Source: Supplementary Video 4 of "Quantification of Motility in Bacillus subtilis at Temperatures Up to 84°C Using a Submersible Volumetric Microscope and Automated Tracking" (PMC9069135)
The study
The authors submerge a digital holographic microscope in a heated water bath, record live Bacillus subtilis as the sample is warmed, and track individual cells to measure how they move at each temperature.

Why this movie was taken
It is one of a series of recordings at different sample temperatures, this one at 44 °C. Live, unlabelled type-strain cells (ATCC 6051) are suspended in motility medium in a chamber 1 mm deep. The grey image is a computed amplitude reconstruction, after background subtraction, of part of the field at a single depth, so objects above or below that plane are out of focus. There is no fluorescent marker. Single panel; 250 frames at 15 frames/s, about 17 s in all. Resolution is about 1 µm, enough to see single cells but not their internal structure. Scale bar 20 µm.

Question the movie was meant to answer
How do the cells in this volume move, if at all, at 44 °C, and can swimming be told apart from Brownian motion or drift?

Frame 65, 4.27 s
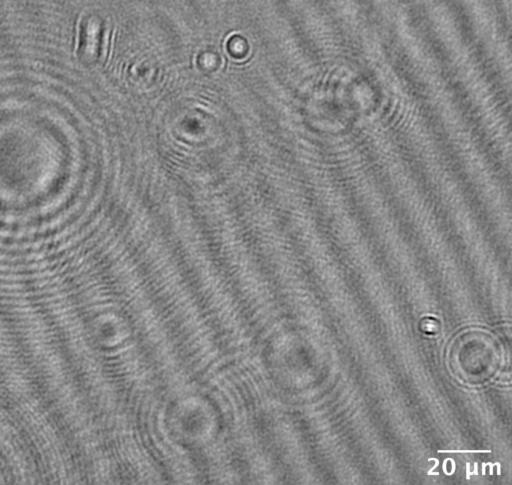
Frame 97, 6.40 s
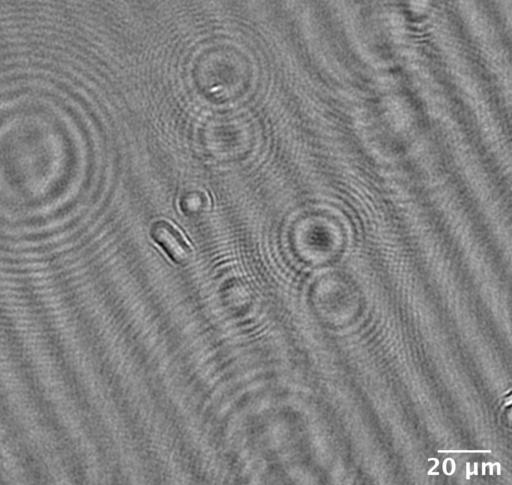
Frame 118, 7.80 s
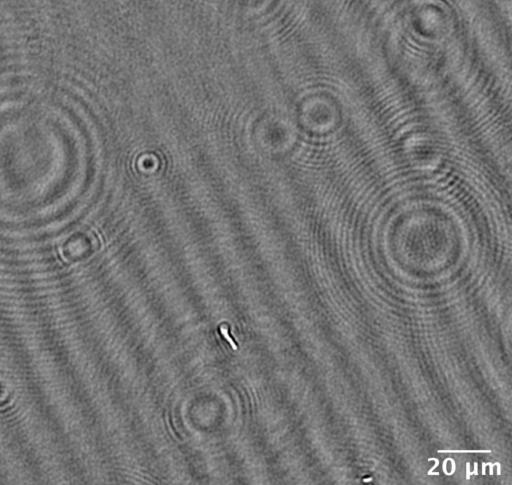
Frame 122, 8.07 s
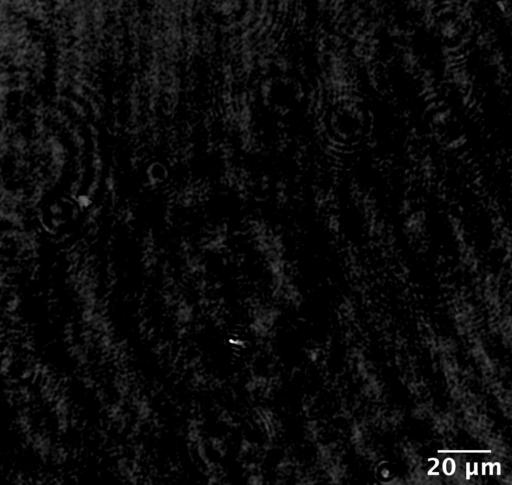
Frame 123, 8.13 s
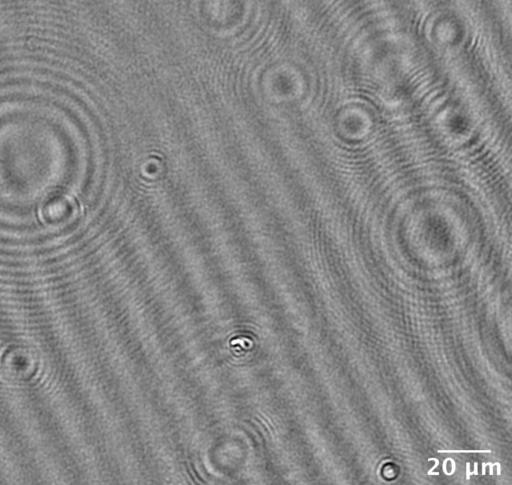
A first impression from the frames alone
Single cells hold smooth arcs through more than 90 degrees, and the arcs run in both senses. Seen: linked across the sheets, the lower-right cell heads up and left, then left, then down, then slightly right. This is close to a half-circle of very roughly 45-50 µm radius over about 4 s, without an obvious stop. The late arc cell turns in the same sense, from up-left to left to down. The small cell below the clump turns in the opposite sense, from down to left to up. Established: near a solid wall, left-handed flagellar bundles make cells circle in a fixed sense set by which side the wall lies on. Inference: opposite senses in one view do not fit circling at one wall. The cells may be swimming on wide helices, or have bent bodies or off-axis bundles that steer them. The notes call these 'smooth curves' but do not examine their persistence or handedness.

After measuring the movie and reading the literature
Arc-like bacterial paths show no lasting turning sense
Three bacteria picked out at 44 °C do turn through wide angles in both senses, but one of the three paths is really two straight runs with a sharp corner, and across 35 tracked paths the left or right sense of turning is not remembered for even a second, as expected of ordinary run-and-turn swimming.

The first reader saw three bacteria bend through wide arcs, two anticlockwise and one clockwise, and asked whether cells steer along helices rather than circle at a wall.

I refocused the ring patterns numerically to get each cell's distance from the displayed plane and tracked frame by frame. The turns are real in 3 of 3 cells. The main cell turns 195° over frames 50-126, near a circle of 47.7 µm radius, and is not swapped at the overlap near 6 s.

'Smooth arc' fails for 1 of 3. The cell under the clump makes two straight runs joined by a corner of about 110° at frame 110. The other two look kinked against arcs with measurement noise only, but once rotational diffusion of 0.1 rad²/s is added their turning is as concentrated as observed in 16-21% of simulations. They may be arcs or linked runs; this movie cannot tell.

The group test asks whether turning sense lasts. In 35 tracks, large turns go left 16 times and right 14; consecutive turns share a sense in 16 of 28. Signed turning rate has correlation 0.03 at 0.67 s, 95% interval -0.20 to 0.19. Simulated populations in which every cell steers give 0.43-0.51 at moderate diffusion, so that is disfavoured; at stronger diffusion they give 0.27-0.33, less clearly excluded; and steering by one cell in ten would be missed. Both senses in one view therefore need no special mechanism.

One-wall circling does not fit the main cell, whose depth changes by about 100 µm, or the clump cell (42 µm change). Wall positions are unknown. Flow is not the cause: drift is about 5 µm/s against 35 µm/s swimming.

Against the ordinary reading, the main cell's turns nearly all share one sense, which my hand-set run-and-tumble model reproduces in 1.4% of windows. It was selected by eye among about 42 tracks. Eight of 19 tracks with two or more turns kept one sense. The other four movies gave too few swimmers to test.

Seen: paths, depths, turn senses, one sharp corner. Untested: cause. Flagella are invisible, so tumbles are inferred. The source paper already classes 30 of 57 tracks at 44 °C as tumbling, and 3D tracking reports run-tumble in B. subtilis (PMC4659942). I rate ordinary run-and-turn swimming at about 75%, with persistent steering by a minority left open at about 10%.

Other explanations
Steady steering (helix, bent body, off-axis bundle). For: A's turns are all one sense at two of three penalties (one -4° turn at the finest), A and C fit arc plus rotational diffusion, A's 3D bend normals all have positive z. Against: no turn-sense memory in 35 tracks; B has a corner. About 12% for a minority of cells, 5% as a general rule. Torsion was not usefully measured.

Circling at one wall: A's |z| changes by about 100 µm and B's by 42 µm, so neither stays at a wall parallel to the image; C (78-102 µm) is less decisive. Wall positions unknown. About 3%. The reader's rejection of one-wall circling stands for A and B.

Rotational diffusion alone: at 0.1 rad²/s it gives 1 turn >40° against 30 observed, and A-like arcs in 0.15% of windows. About 5%; higher diffusion not tested on that count.

Flow: drift about 5 µm/s, cells cross in all directions. Under 2%.

Identity swap: excluded for A at the crossing.

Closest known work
Nearest, opened: PMC4659942 (passages): 3D tracking reports run-tumble motility in B. subtilis; for E. coli a mean turn of 57°, runs of 0.64 s, 40 µm/s; it warns that projection distorts turn angles. Same behaviour; differs in method and in having no high-temperature B. subtilis or turn-handedness result in the passages read.

PMC9069135 (source, opened): run-and-tumble is the commonest 44 °C class (30 of 57); no turn-sense persistence.

Abstract or opening only: PMC3909247 (helical swimming of P. aeruginosa by holographic tracking), PMC5435708 (E. coli turn angle and cell length), PMC4438609 (surface circling).

Left as new: only a small measurement, no detectable turn-sense memory at 0.67-1 s in 35 tracks of one 44 °C movie. That is the expected result.

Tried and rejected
My first claim that all three paths are more kinked than any arc: withdrawn for A and C once rotational diffusion was added. BIC line/circle/polyline (35 of 35 polyline): biased against noisy arcs, not used. Sign of the refocused imaginary part as side of focus: both signs occur (1159 negative, 971 positive), not validated; only |z| used. Other movies: too few linked swimmers, so their silence is not evidence. First detection run timed out, replaced. Circle-rms test in a check: B's circle misfit is reached in 11% of simulations at diffusion 0.2, so B's rejection rests on its corner, not on circle misfit alone.

